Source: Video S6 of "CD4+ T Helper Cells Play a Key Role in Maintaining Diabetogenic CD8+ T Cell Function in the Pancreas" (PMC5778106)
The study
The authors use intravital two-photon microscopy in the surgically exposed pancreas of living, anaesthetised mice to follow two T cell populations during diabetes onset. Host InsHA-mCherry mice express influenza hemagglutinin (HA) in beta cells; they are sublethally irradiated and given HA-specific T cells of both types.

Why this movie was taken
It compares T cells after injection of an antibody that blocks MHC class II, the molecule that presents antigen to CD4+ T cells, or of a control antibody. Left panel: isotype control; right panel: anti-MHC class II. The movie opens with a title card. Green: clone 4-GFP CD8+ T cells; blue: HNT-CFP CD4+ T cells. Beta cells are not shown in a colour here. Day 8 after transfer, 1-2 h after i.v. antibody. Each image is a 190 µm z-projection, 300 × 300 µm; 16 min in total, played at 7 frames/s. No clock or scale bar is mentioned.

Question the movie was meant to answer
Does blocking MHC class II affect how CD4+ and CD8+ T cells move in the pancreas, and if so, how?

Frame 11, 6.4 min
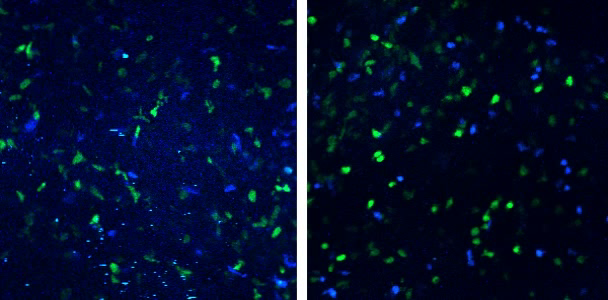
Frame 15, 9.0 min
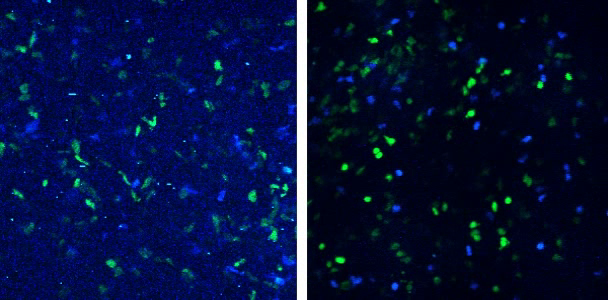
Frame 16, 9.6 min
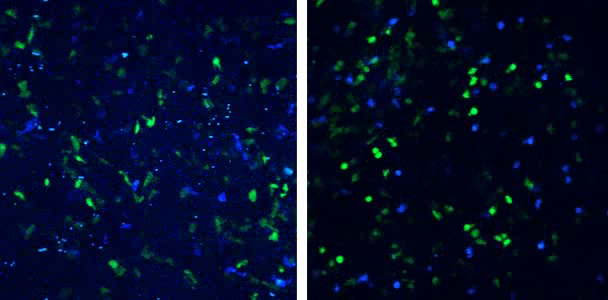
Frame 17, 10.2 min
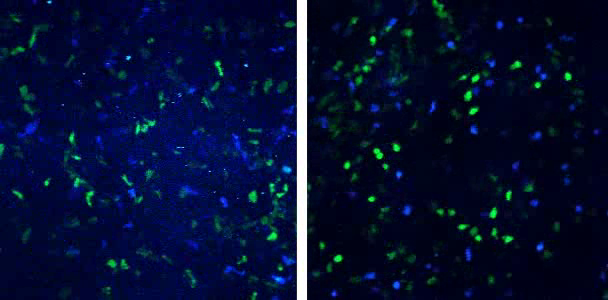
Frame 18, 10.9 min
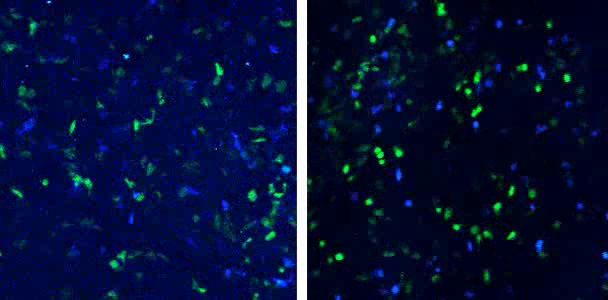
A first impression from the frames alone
A long-arrested round CD4+ cell dims and is replaced by two neighbouring CD4+ bodies: possible division. The cell stays compact and almost in place from 6.4 to about 12.2 min, shifts about 10 µm by 13.4 min and looks dimmer at 14.1 min. From 14.7 to 16.0 min two smaller, dim CD4+ bodies lie about 8-11 µm apart at that place, and no other CD4+ cell is seen crawling in. Rounding, arrest and then two similar dim bodies is what division would look like. If so, some residual arrest under class II block would be mitotic, not antigen-held. Alternatives are a second cell rising from depth, one cell stretched with a dim middle, or compression. The notes do not mention it.

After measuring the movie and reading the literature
Apparent CD4+ T cell division is probably two cells
One still helper T cell that seems to split in two is more likely two separate cells meeting in a flattened image, but the original depth data would be needed to exclude division.

Stated first: the decisive test, following both bodies through depth, cannot be run on these projected movies. All below concerns one cell and one event.

The question was whether a resting CD4+ T cell divided on camera in a pancreas where MHC class II had been blocked. If so, some arrest left under blockade could be mitosis rather than antigen recognition.

The appearance is real. One compact body stays near one place in frames 11-21, dims, and is followed by two bodies in frames 24, 25 and 26. The times were wrong: ten of 26 frames are a title card, so image frames are about 64 s apart (inferred with Video S1's clock).

The statement that no other CD4+ cell was nearby does not hold. A faint CD4+-coloured body lies 28 µm away and ranks first or second of about 50 local peaks in 4 of 4 frames, 15-18. It is not found in frames 19-21, where compression flattens the image, and a peak stands closer in frame 22. The link to the second body is inferred, and 20% of random spots nearby would also have such a neighbour within 30 µm, so this alone is weak.

Other signs lean the same way. The first cell moved about 14 µm before the pair appeared. Its signal was unchanged when the second body arrived, 3225 then 3260, while 35 other cells stayed steady. The gap then shrank from 10 to 7 µm. The cell was of ordinary CD4+ size, 6.2 against 6.4 µm. Brightening and dimming as large as this occur in 43 of 365 and 32 of 194 other tracks.

Against this reading: total signal is near that of frames 20-22, as division predicts, and the cell is elongated in frame 23. A third of CD4+ detections are equally elongated, however, and the axis does not match the later pair.

The authors' dividing CD8+ cell in Video S4 is large, stationary, elongates, and leaves two abutting daughters. Over six movies, CD4+ one-becomes-two and two-becomes-one events balance, 100 against 105, although S3's second part (23/14) and S4 (2/0) lean to splitting. That search misses abutting daughters and says nothing about the division rate.

The paper films CD8+ division only; Figure 3 shows some CD4+ cells still arrested under blockade, without asking why. T cell division under two-photon imaging is known. Two cells meeting in projection is most likely, about 75%; division about 15%; one distorted body about 10%. Depth movement and mitosis are both untested.

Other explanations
Division, about 15% (1 event). For: still phase, one body then two, total signal near that of frames 20-22, and aspect ratio 1.5 in frame 23. Against: elongation is not specific (1.69 in frame 15; 33% of 636 CD4+ detections reach 1.5), and the frame-23 axis (60 degrees) is not the line joining the pair in frame 24 (about 11-14 degrees from the coordinates); normal size; shift before the pair; gap shrinks. My earlier statement that there is no elongated intermediate was too strong and is withdrawn.
One cell with a dim middle, or compression, about 10%. For: block artefacts from frame 16; bodies nearly merge in 26. Against: union signal rises while the first body is unchanged; clear gap in 24-25.
Whole-field dimming: rejected, 35 reference cells near constant. Repeated image frames: rejected, all 16 differ.

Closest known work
PMC5778106 (source, opened in passages): CD8+ division filmed in the same tissue; the mother is large and round and the daughters stay abutting. Differs: CD8+, and not linked to class II blockade. PMC3606384 (opened, division passages; nearest outside paper): two-photon imaging of CD8+ T cell division in lymph node, usually in contact with a sessile antigen-presenting cell; it cites earlier imaging of CD4+ and CD8+ division after detachment. Differs: organ, antigen, no class II blockade. PMC5990596 (opened, searched for division): same group's pancreas imaging; returned passages concern motility. PMC7423972 (abstract in search only): mitotic rounding. What would be left as new, if division were real, is one CD4+ division in the pancreas under blockade; the evidence does not establish it.

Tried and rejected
One-to-two search: the first version missed the target and is not used. The looser version finds it (frame 24, panel x 164, y 138) but misses the S4 CD8+ division, whose saturated daughters abut; it measures meetings and separations only. Masks differ between S5/S6 and S1-S4 because of the extra red channel. S3's opening stills of each part were excluded as static. S4 diameter (11.2 µm) and daughter separation (2.7-7.6 µm) come from a saturated cell and are approximate; S4 is displayed at a larger pixel scale, so the size comparison within S6 CD4+ cells is the safer one. My earlier wording 'filmed at different magnification' is withdrawn: only display scale is known. Searches found no report of this event.

